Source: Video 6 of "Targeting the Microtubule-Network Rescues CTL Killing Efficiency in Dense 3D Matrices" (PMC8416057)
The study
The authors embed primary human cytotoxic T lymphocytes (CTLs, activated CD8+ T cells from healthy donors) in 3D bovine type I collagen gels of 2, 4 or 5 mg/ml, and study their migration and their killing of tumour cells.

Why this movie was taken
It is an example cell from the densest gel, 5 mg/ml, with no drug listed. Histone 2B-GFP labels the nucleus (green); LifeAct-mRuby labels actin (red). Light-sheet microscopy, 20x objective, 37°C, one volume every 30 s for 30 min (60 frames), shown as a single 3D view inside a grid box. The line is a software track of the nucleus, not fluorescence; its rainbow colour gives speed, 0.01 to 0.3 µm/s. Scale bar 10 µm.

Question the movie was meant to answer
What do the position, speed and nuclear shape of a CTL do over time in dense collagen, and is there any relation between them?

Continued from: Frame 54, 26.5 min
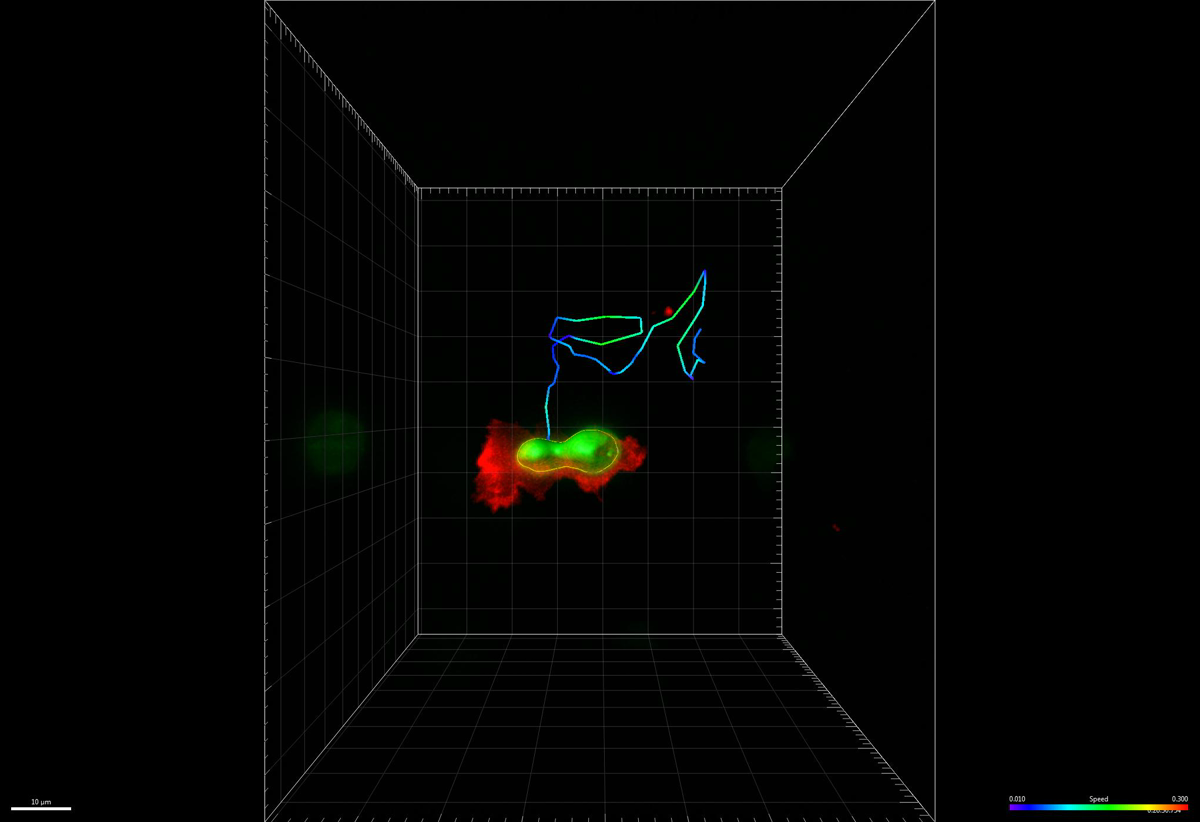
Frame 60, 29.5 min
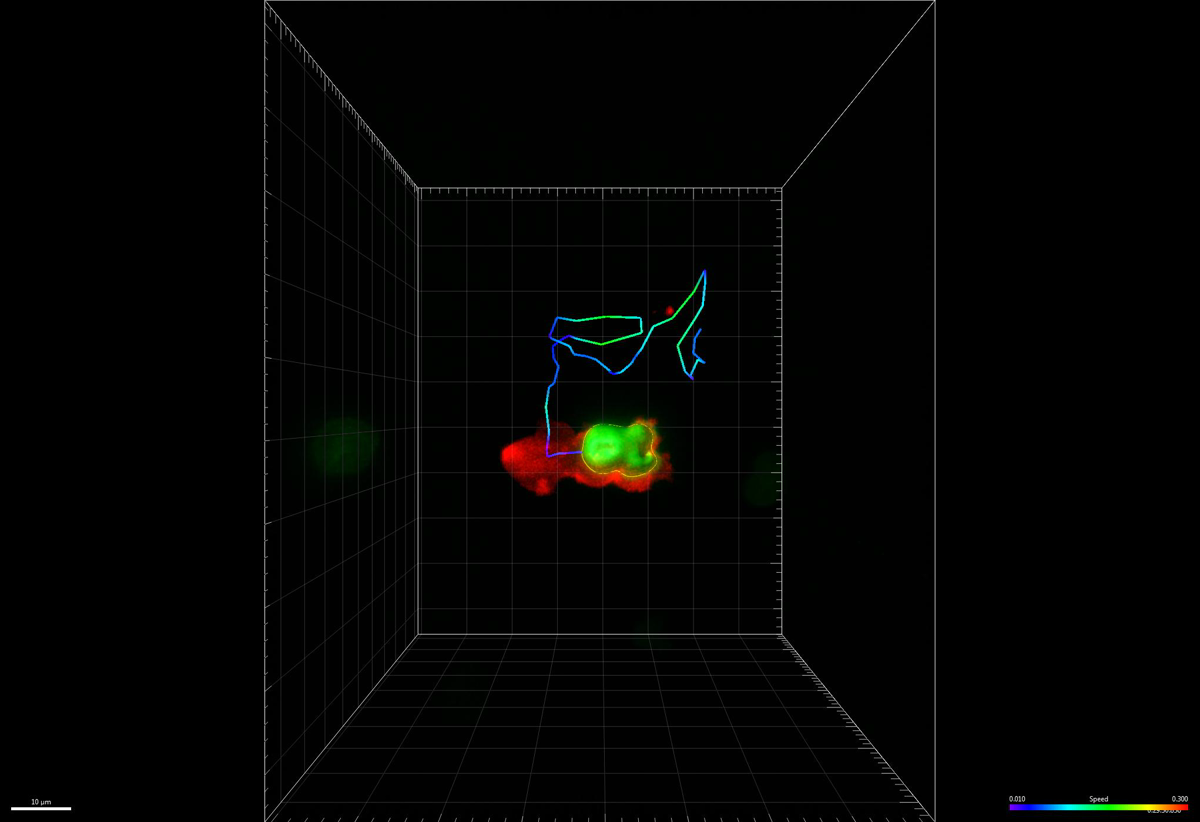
The CTL completes its slow passage, drawing the rest of its nucleus through the waist and holding its direction. H2B empties from the rear lobe by 27.5 min and the nucleus is compact by 28.5 min. The waist stays within about 2 µm until the chromatin has passed, again favouring a pore or fibre edge, though an anchored actomyosin ring remains possible.

Behind it, the ragged LifeAct mass rounds up, then tapers and moves forward about 4 µm. This corrects my suggestion of a rival front: it was probably a contracting rear squeezing the nucleus ahead.

At 29.0 min the nucleus's leading end forks, one bud toward each of two actin-rich points, as if meeting another fibre or being pulled both ways. By 29.5 min the fork has largely closed into a shallowly indented shape.

The nucleus keeps to about 1 to 2 µm per 30 s whether dumbbell-shaped, compact or forked. Over this movie, no single nuclear shape predicts speed; the coordination of front and rear probably matters as well.

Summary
The CTL advances in amoeboid fashion: LifeAct-rich protrusions probe the matrix, and the nucleus is then moved into one of them, probably by actomyosin contraction. The collagen is unlabelled, so confinement is inferred. The cell abandons its first fronts, then reverses and runs roughly 10 µm in a minute (0–4.5 min). Its nucleus enters a waist but backs out by 7.5 min, snags on a different path at 8–9 min and frees itself by 10 min. It is compact and slow around 10.5–11 min, passes another waist by 12.5 min and moves on in the same direction while deformed. It bends between two fronts at 15 min, then makes a fast excursion that fails, returning by about 18.5 min. After a round pause it chooses a new front (20–22 min), passes a waist at 23–25 min and slowly completes another at 25.5–28.5 min. The path is about 135 µm in projection, yet the cell ends only about 24 µm from its start, so persistence is low. Example cells in the study's 2 and 4 mg/ml movies cover similar paths but end very roughly 60 and 90 µm away; one cell each cannot establish an effect of density.

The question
The movie answers this partly. Position, speed and nuclear shape all change within minutes, and the nucleus repeatedly bends, pinches and recovers, but shape does not predict speed: across the 59 steps, neither elongation nor indentation of the projected nucleus correlates significantly with distance moved in 30 s (rank correlations about 0.1). Rounded nuclei were mostly slow, about 1 to 2.5 µm per 30 s (10–11, 19–20.5 min). Deformed nuclei were fast at 4.5, 16.5, 18 and 23 min, but slow at 6.5, 9 and 25.5–26.5 min. The best-supported pattern is that the fastest runs involve an elongated or indented nucleus, while deformation alone does not ensure travel. This fits work in which nuclei of other cell types dent deeply around slender obstacles without slowing (PMC9376816). This is one cell, measured in a projection that hides depth, and the collagen density cannot be confirmed from the frames.

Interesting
1. The nuclear waist stays within about 1 to 2 µm while chromatin passes through it (6.5–7 and 25.5–27 min), and is about 5 µm wide. I am moderately confident that this marks a fixed pore or fibre; an anchored actomyosin ring remains possible. Imaging collagen by reflection together with a myosin II reporter, or inhibiting myosin II, could separate these.

2. The leading actin enters a route from which the nucleus then withdraws (7–7.5 min). Amoeboid leukocytes are reported to use the nucleus as a gauge to select larger pores (PMC12307229), so it may veto routes here too. Confidence is low to moderate, because a competing front or signal could cause the reversal. Microchannels with forks of known width, using CTLs with altered lamin A/C, would test this.

3. A small LifeAct-positive body without detectable H2B lies near the starting area at the outset, dims over about 2 min, is covered by the CTL, and is bright again at almost the same place from 9 min to the end, with the same tiny satellite beside it. It is probably one stranded fragment that was there from the beginning. Its recovery after the cell passed over it argues against bleaching and hints that contact could resupply it with actin or membrane, though a shift in depth could also change its brightness. Confidence is moderate that it is one structure, low for resupply. A membrane dye and photobleaching of the body could show whether it is sealed or still connected.

